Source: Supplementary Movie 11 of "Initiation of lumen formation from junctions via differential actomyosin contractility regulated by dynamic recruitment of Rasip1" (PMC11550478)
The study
The authors film living, anaesthetised zebrafish embryos while the dorsal longitudinal anastomotic vessel forms. Tip cells of neighbouring sprouts meet, make a cell-cell contact, and a new lumen forms between them. The authors test how the protein Rasip1 and actomyosin contractility act in this, using reporters, mutants, drugs and light-controlled tools.

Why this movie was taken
It is the wild-type recording of non-muscle myosin II alongside junctions during de novo lumen formation. Cdh5-Venus (green) reports VE-cadherin, an adherens junction protein. Myl9a-GFP (shown in red) reports myosin light chain in endothelial cells. Venus and GFP were imaged sequentially on a confocal microscope. Three stacked panels appear to be the merge (top), Cdh5 alone (middle) and Myl9a alone (bottom). Imaging starts at 30 hours post-fertilization. The printed clock, apparently minutes:seconds, runs from 00:00 to 42:26, about 38 s per distinct frame. No scale is given.

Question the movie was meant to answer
Where are Cdh5 and Myl9a relative to each other at the contact, and does the shape or position of either signal change over time?

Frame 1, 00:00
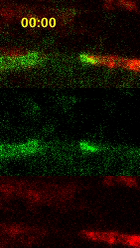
Endothelial tip cells of neighbouring sprouts are joining to build the dorsal longitudinal anastomotic vessel. In zebrafish, such cells are known to touch through filopodia and gather VE-cadherin into a small junctional patch. The patch usually opens into a ring as junctional proteins clear from its centre, leaving apical membrane where a lumen can form. Myosin II pulls on actin and could tense the junction, pull it apart or help clear it, so where and when it acts matters. Rasip1 is thought from other work to restrain this contractility locally. This wild-type recording tests how myosin, reported by Myl9a, is arranged around the Cdh5 junction as the contact matures.

At the start, Cdh5 is concentrated in one short, compact patch, probably a young contact, with no resolvable ring or lumen. Myl9a fills a slender endothelial process leading away from the patch on one side and overlaps Cdh5 mainly at that end, although close GFP and Venus spectra make faint overlap uncertain. Across a weakly labelled gap, a second Cdh5 domain is broader and more diffuse, with weaker Myl9a, perhaps another contact. The unequal Myl9a may reflect different reporter expression between cells, so it does not by itself show unequal contractility.

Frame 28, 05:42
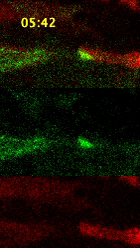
Myosin now reaches the far end of the young contact and lies along one flank of the junction, instead of overlapping mainly its process-side end. From about two minutes on, Myl9a edges past the upper side of the Cdh5 patch, and it stays there through 05:42. The endothelial process may be sliding its actomyosin cortex over the contact, or myosin may be newly recruited there. A slight tilt of the cells could also separate the two signals.

The junction is already being remodelled. A thin Cdh5 tail stretches from the patch back along the process from about 01:54, then withdraws between 05:04 and 05:42, leaving the patch about a fifth shorter than at the start. VE-cadherin probably spreads briefly along the process and is then gathered back, or that strand of contact is lost. The patch shows no cleared centre, so nothing yet indicates a ring or lumen. Myl9a dims along the process and at its thick base while it holds up at the contact, perhaps reflecting cortical redistribution.

Across the gap, the diffuse Cdh5 domain has begun to resolve into two borders that converge toward the contact. They are probably opposite sides of an older, elongated junction, though a focus shift could also reveal them. Myl9a there stays weak and diffuse, with no clear enrichment along either border.

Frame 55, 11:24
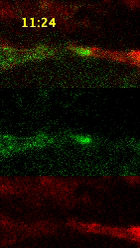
The endothelial process now extends past the young contact toward the neighbouring junction, after the contact itself has turned into line with the vessel. The Cdh5 patch swings from oblique to nearly parallel with the vessel axis between about 06:58 and 08:52, while the Myl9a tip still holds at its far end. Only then, from 10:08 to 11:24, does the tip taper into the weakly labelled gap, and the patch gains a faint tail in the same direction. Because realignment comes first, it is more likely to reflect actomyosin pulling along the process, or cell rotation, than VE-cadherin following the new protrusion. The later tail does fit VE-cadherin being laid down behind an advancing edge. The dorsal tissue nearby hardly shifts along the axis, so the advance probably belongs to the cell.

Myosin is uneven: by 11:24 Myl9a is brightest just at the process-side end of the patch and farther back, and faint in the new tip. This suggests the tip is a thin protrusion rather than a strongly contractile one, although thinness alone would dim it. Cdh5 stays densest within the patch, with no lasting cleared centre, so there is still no ring or lumen.

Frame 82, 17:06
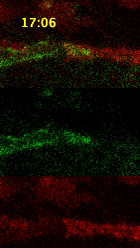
The young contact is spreading from a compact adhesion into a broader junction, probably the first step toward a ring. The dense Cdh5 patch loosens after about 13:18, and at 15:12 it briefly resembles a small loop with a dim centre. By 17:06 it is a longer, dimmer, uneven band without a stable clearing, so no lumen can be claimed. VE-cadherin is probably redistributing toward the growing edges, though noise or tilting of the junction could mimic a small ring.

Myosin now covers the contact: the thin Myl9a tip fills out into a broad, blunt front that flanks Cdh5 on both sides and overlaps it. Because Myl9a strengthens there while Cdh5 dims, bleed-through is an unlikely explanation. Actomyosin may be helping to remodel the junction, or a thicker part of the cell may simply have spread over it; myosin abundance alone does not measure tension.

In the neighbouring junction, the two Cdh5 borders sharpen, while Myl9a rises modestly in patches between and above them.

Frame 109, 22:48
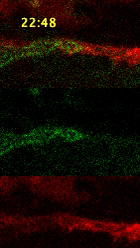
The young contact is probably opening into a junctional ring while it joins the neighbouring junction. Cdh5 bridges the weakly labelled gap from about 17:44 to 19:38, and the two domains stay continuous afterward. From about 20:54 to 22:48, Cdh5 at the process-side end outlines a small loop with a dimmer centre. This outlasts the brief loop at 15:12, making VE-cadherin clearance from the middle more credible, though tilt or noise could still contribute. A cleared patch could provide apical membrane, but no open lumen is resolved.

Myl9a still overlaps the loop and continues along its lower flank into the process, without clear exclusion from its centre. The blunt myosin front seen at 17:06 softens into a tapered band and advances toward the neighbour by a little under half the length of the original patch. Myl9a meanwhile becomes strongest well behind the contact, where the cell is thicker. The surrounding dorsal tissue barely shifts along the axis, so the process cell itself is probably moving forward and bringing its thicker part closer. Rearward shift of actomyosin or new cortical recruitment could add to this and cannot be separated from it.

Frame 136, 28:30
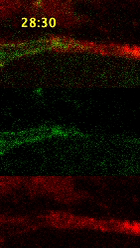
The young contact's first ring collapses as myosin rises over it. The Cdh5 loop is clearest up to about 23:26, then its dim centre fades through 25:20 to 25:58, and by about 27:14 the borders have merged into a dense streak with a thin tail toward the process. Over the same contact Myl9a increases by roughly a fifth between 24:04 and 26:36. In other wild-type zebrafish contacts, immature rings also close with Myl9a enrichment before stable luminal pockets form (PMC11564304). Contractility could therefore be closing this ring, although a thicker cell edge moving over the contact would give the same increase.

From about 26:36, Myl9a again ends in a broad, blunt front, with an abrupt drop beyond it. By 27:52 to 28:30 a Myl9a band crosses the cell at this front, beside the densest Cdh5, so myosin may be gathering VE-cadherin at the meeting point of the two junctions.

The neighbouring junction keeps two separate Cdh5 borders with a dimmer strip between them, converging on the dense Cdh5 spot. Myl9a is weak there but somewhat higher along the upper border than in the strip; along the lower border no difference is resolved. No open lumen is resolved.

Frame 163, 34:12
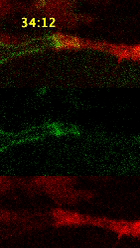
The process cell gathers myosin onto the contact while the contact shortens and a new ring opens inside it. From about 29:08 the dense Cdh5 spot stretches into a bar across the vessel axis, right at the Myl9a front, like a partition between the young contact and its neighbour. From about 31:02 two Cdh5 borders run from this bar toward the process around a clearly dimmer middle, and they persist to 34:12. By about 32:18 the faint process-side tail draws in to a smaller terminal spot that closes the outline. VE-cadherin is probably clearing from the middle again, this time more stably than in the earlier loops.

From about 31:02 Myl9a brightens over the contact by about a third, and by 34:12 it fills a compact block matching the Cdh5 domain, with a sharp drop beyond it. The process behind narrows and dims into a neck, so recruitment, cortical flow or cytoplasm bunching at the contact could each explain this. Myl9a covers the ring's middle, with an excess only along the lower border. A small spike from the thick cell region at 34:12 is probably a filopodium or retraction fibre.

In the neighbouring junction the Cdh5 borders become more distinct. Near the young contact, Myl9a is slightly higher along both borders than between them, which could be early myosin depletion from future apical membrane, though the signal is faint and bleed-through is not excluded. No open lumen is resolved.

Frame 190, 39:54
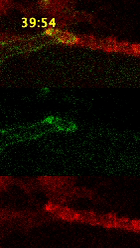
The young contact's ring matures while the partition separating it from the neighbouring junction breaks up. From 34:50 the Cdh5 bar splits into a dense spot on the upper border, at the far pole, and a smaller one on the lower border. Cdh5 between them drops by about half by 38:00 and stays low, though not absent, at 39:54. The ring becomes rounder, with two borders, a dimmer middle and a dense process-side end. VE-cadherin has now stayed cleared from the middle for almost nine minutes, so redistribution to the edges is more likely than noise. The weakening partition suggests that two apical patches are starting to join, although no open lumen is resolved.

Myosin partly follows this pattern. The blunt Myl9a block narrows into a tapered tip, and from 36:06 a bright Myl9a focus overlaps the dense far-pole Cdh5 spot. At 38:38 to 39:54 Myl9a is also about a fifth higher along the lower border than in the middle, and transiently high at the process-side pole. Actomyosin may be reinforcing or pulling on these sites, and could be drawing Cdh5 out of the partition. Yet the upper border is not enriched and the ring's middle keeps substantial Myl9a, so myosin clearance does not visibly accompany Cdh5 clearance; cortex above or below the ring could mask it.

The neck behind fills out by the end, probably as cytoplasm or cortex moves forward, so the earlier bunching at the contact was transient. In the neighbouring junction Myl9a remains weak, slightly higher at the borders than between them.

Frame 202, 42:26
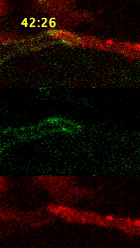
The contact's ring persists and lengthens by about a tenth as its process-side end moves outward, so VE-cadherin has now marked two borders around a dimmer middle for more than eleven minutes. The partition toward the neighbouring junction thins further: by 42:26 Cdh5 between the upper and lower spots is almost as low as in the ring's centre. The dense Cdh5 spot at the far pole loosens after 41:10 and spreads along the upper border, while the lower border appears to run on into the neighbour's. The two junctions are probably merging into one longer outline, which would connect their apical patches, though dimmer Cdh5 and noise leave that uncertain.

The Myl9a focus at that pole also disperses: it holds through 40:32, broadens by 41:48, and ends as a band set slightly back from the tip, mostly along the upper flank and the middle, no longer favouring the lower border. Actomyosin may be releasing the pole or flowing along the cortex. A separate focus brightens farther back in the process from about 40:32, away from resolved Cdh5.

Myl9a still overlaps the ring's middle. The movie thus shows Cdh5 reorganising from patch to ring beneath shifting myosin, without demonstrating myosin clearance from this ring or an open lumen.

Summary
Endothelial tip cells join through VE-cadherin, then rearrange that adhesion into a ring whose interior can become apical membrane. Actomyosin could tense the junction or help clear its centre. At 00:00, Cdh5 marks a compact patch at one end of a Myl9a-rich process, separated from a broader neighbouring junction. The patch turns into line with the vessel axis between about 06:58 and 08:52, and the process then extends past it. Over the movie the process front advances by about 1.7 times the original patch length, while nearby dorsal tissue hardly moves along the axis. Cdh5 bridges the gap between 17:44 and 19:38. A small loop around 15:12 is brief; a second, from about 20:54, fades after 23:26 and has collapsed by 27:14 as Myl9a rises over it. From 29:08 Cdh5 forms a bar across the contact, and from about 31:02 to 42:26 a ring with a dimmer middle persists beside it. Myl9a forms a blunt block over the contact around 34:12, then a transient focus at the far pole, then spreads along the upper flank. From 34:50 the Cdh5 bar breaks up, so the ring and its neighbour are probably merging. No open lumen is resolved.

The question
The movie answers this partly. Both signals change. Cdh5 goes from a patch (00:00, 11:24) through a transient loop (22:48) and a transverse bar with a new ring (31:02, 34:12) to paired borders (42:26). Myl9a first overlaps mainly the patch's process-side end, then extends past it, covers the contact as a blunt block (34:12), briefly favours the poles and lower border (39:54), and finally the upper flank (42:26). Overlap is therefore substantial but shifting, and dense Cdh5 does not always coincide with the strongest Myl9a. Myl9a remains over the young ring's middle, so its clearance from prospective apical membrane is not shown there. In the neighbouring junction Myl9a becomes slightly lower between the borders than along them near the contact, a faint hint of depletion. Cortex above or below, spectral overlap and the unknown scale limit finer localisation. One wild-type recording cannot establish what myosin does.

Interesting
Ring formation is apparently reversible: loops around 15:12 and 22:48 disappear before the longer-lasting outline, and Myl9a over the contact rises by about a fifth as the second one closes. Wild-type contacts elsewhere show immature rings collapsing with Myl9a enrichment before stable pockets form (PMC11564304). Contractility may thus reset early rings. Confidence is moderate, because tilt or a thicker cell edge could contribute. Releasing RhoA activity locally with light during a first ring would test whether it then persists.

A Cdh5 partition separates the young contact from its neighbour, then splits from 34:50 and is almost gone by 42:26, soon after a Myl9a focus forms at its upper end. Myosin may pull the partition aside and so join two apical patches. The Cdh5 loss is fairly secure; the cause and true fusion are not shown. An apical marker such as podocalyxin, with laser ablation of the focus, would test both.

Myl9a is persistently stronger in the process than beside the neighbouring junction, and at 42:26 a focus lies in the process away from resolved Cdh5. One partner may supply more contractile force, with a separate cortical site behind the contact. Confidence is low, since reporter expression or cell thickness may differ. Endogenous myosin tagging and a volume marker could test this.

